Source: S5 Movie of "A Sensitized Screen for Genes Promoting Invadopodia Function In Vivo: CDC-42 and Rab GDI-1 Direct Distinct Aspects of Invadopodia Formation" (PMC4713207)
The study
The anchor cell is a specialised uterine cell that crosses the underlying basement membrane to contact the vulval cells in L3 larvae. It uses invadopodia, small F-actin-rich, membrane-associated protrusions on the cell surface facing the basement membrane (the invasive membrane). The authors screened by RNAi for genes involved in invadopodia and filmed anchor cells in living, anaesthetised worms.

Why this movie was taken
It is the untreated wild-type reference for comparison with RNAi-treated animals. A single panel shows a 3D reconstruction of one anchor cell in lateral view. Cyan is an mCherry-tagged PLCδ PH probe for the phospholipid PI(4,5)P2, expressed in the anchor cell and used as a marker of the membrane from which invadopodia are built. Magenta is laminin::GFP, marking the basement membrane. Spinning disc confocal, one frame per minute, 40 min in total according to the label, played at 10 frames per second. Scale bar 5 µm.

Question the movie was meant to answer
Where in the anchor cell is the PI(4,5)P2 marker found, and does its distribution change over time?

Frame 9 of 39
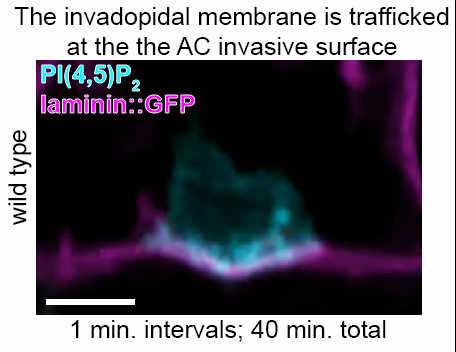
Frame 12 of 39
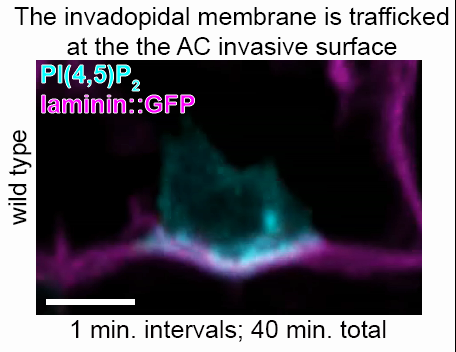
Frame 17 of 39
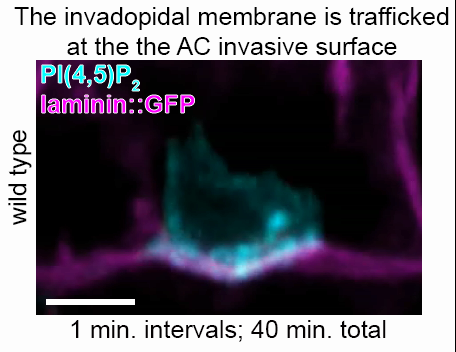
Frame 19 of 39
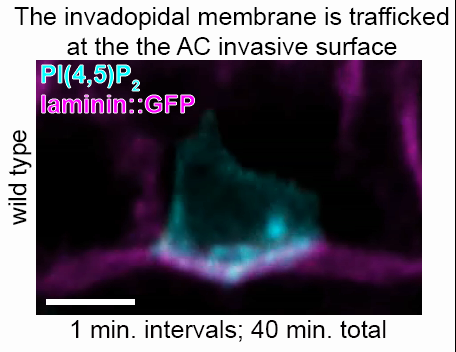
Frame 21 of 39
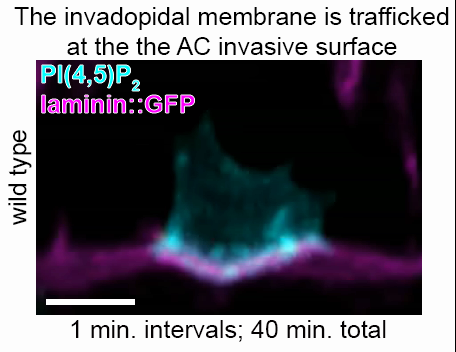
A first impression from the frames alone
The recurrent body lies under a persistent apical corner or spike, at times joined to it by a faint probe streak. Frames: the apical shoulder or spike lies almost directly above the body in frames 10-12, 14-17, 29-30, 35 and 38-39, although the cell outline changes. A faint apico-basal probe streak lies along the same line, best seen in frames 35-37, with shorter stretches in frames 8-10 and 31-32. The notes treat the body and the apical process separately. Inference: the body may sit at the foot of a cytoskeletal track, or on a fold or edge of the lateral membrane, perhaps a contact with a neighbouring uterine cell. Either would explain why it keeps re-forming at one place. A lateral fold seen edge-on would also challenge the reading of the body as a free recycling compartment.

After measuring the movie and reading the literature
Bright membrane body continues upward as a streak
In one filmed wild-type worm anchor cell, a bright membrane-rich body near the invading surface lies in line with a faint streak above it, but the apical corner lies over it for only part of the film, and the flattened view cannot tell a route inside the cell from a surface edge or fold.

The anchor cell gathers its PI(4,5)P2 probe on the membrane it will push through the basement membrane. In this movie a bright body also rises from one flank. The first reader placed it under a persistent apical corner or spike, joined at times by a streak, and proposed a cytoskeletal track or a surface fold.

The corner part mostly fails. The corner stands over the body in frames 8-22 but about 1 µm away afterwards. The two do not move together, and their offset is no smaller than with shuffled times. They share one side of the cell; more cannot be claimed.

The streak is real. It appears in 32 of 39 frames: 7/7, 14/15, 2/6 and 9/11 through the film. It lies within 0.5 µm of the body in 28 of 38 measurable frames, closer than shuffled times predict (0.35 against 0.69 µm; 3% of shifts do as well). That is one cell, and the evidence is uneven: the match is 4/11 at mid height late in the film, and within most single periods it does not beat shuffling. Some of the early overlap is the body's own height. Frames 35-37 show a separated streak. Body and streak also seemed to fade together, but that did not survive shuffling (16% of shifts do as well), so I withdraw it.

The cause is untested, because depth is lost in the rendering. An edge-on ridge or fold is my first choice: the line is narrow, its flanks are equally dim, and in frame 35 it enters the spike. Against this, the line is brighter than the cell's left wall in 26 of 39 frames, the body is brighter still, and the corner does not track the streak. An interior membrane route remains possible; the F-actin rendering of another wild-type cell shows no vertical cable, and microtubules are unexamined. Cytoplasm beside the nucleus is a weaker option.

Among three other lateral movies, gdi-1 RNAi alone shows by eye a column reaching an apical corner, while the measured alignment repeats in none. Each is one animal under RNAi.

The paper shows this cell in Fig 6A and measures only how much probe is at the invasive membrane. S3, S1, Fig 2 and Fig 5 add no streak. The nearest opened work shows the same probe giving false bright domains where zygote membrane forms filopodia. What remains is a modest caution about reading bright bodies in renderings as free compartments.

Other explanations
(1) Interior route or tubular recycling membrane linking body and apical cortex, perhaps on a track: 25%. For: beads in the streak in frames 35-36, beaded column in gdi-1 RNAi, known endolysosomal recycling, body and streak move together. Against: no directed transport was measured; joint fading did not beat shuffling; wild-type F-actin rendering (Fig 5A, another cell) shows no vertical cable, only a small spot above the invasive band. Microtubules are untested. (2) Cytoplasm squeezed beside a dark nucleus: 18%. For: a dark rounded area lies left of the body in frames 9-16. Against: the right flank is equally dim; no nuclear marker. (3) Glow, smoothing or chance overlap in projection: 12%. It may explain the part just above the body in 8-19, but not the separated streak in 35-37. The body-corner pairing is best read as two features sharing one side of the cell.

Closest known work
Nearest opened: PMC6679585, same type of probe (mCherry::PH-PLCδ1) in the C. elegans zygote; bright domains arise from filopodia, with a warning about folds. Left as new: only the description of a body-aligned streak in one anchor cell. PMC4713207 (source, opened): same cell, recycling stated, no streak or corner. PMC7815685 (opened): review citing lysosome exocytosis feeding the anchor-cell protrusion; no streak. PMC4894640 (abstract only): PI(4,5)P2-rich tubular recycling endosomes and actin in worm intestine, precedent for rival 1. PMC3971745, PMC5726793 and PMC3691457 could not be opened, so the original anchor-cell trafficking papers are unchecked.

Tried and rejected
Came out against the claim: body-corner co-movement and alignment beyond shuffling; joint fading of body and streak beyond shuffling, which I had claimed and now withdraw; mid-height body-streak match within single periods; repetition by measurement in the three sister movies. Discarded methods: first body detector, contaminated by the basal band; dip-then-rise detector, not specific. Body glow as the whole cause of the streak is rejected for frames 35-37 only. Laminin in the body: red mostly 0-9 where cyan exceeds 100 above the basal zone, up to 30 at the lower edge in frame 9. Not possible here: z-planes, nuclear, microtubule or neighbour markers, more wild-type cells.

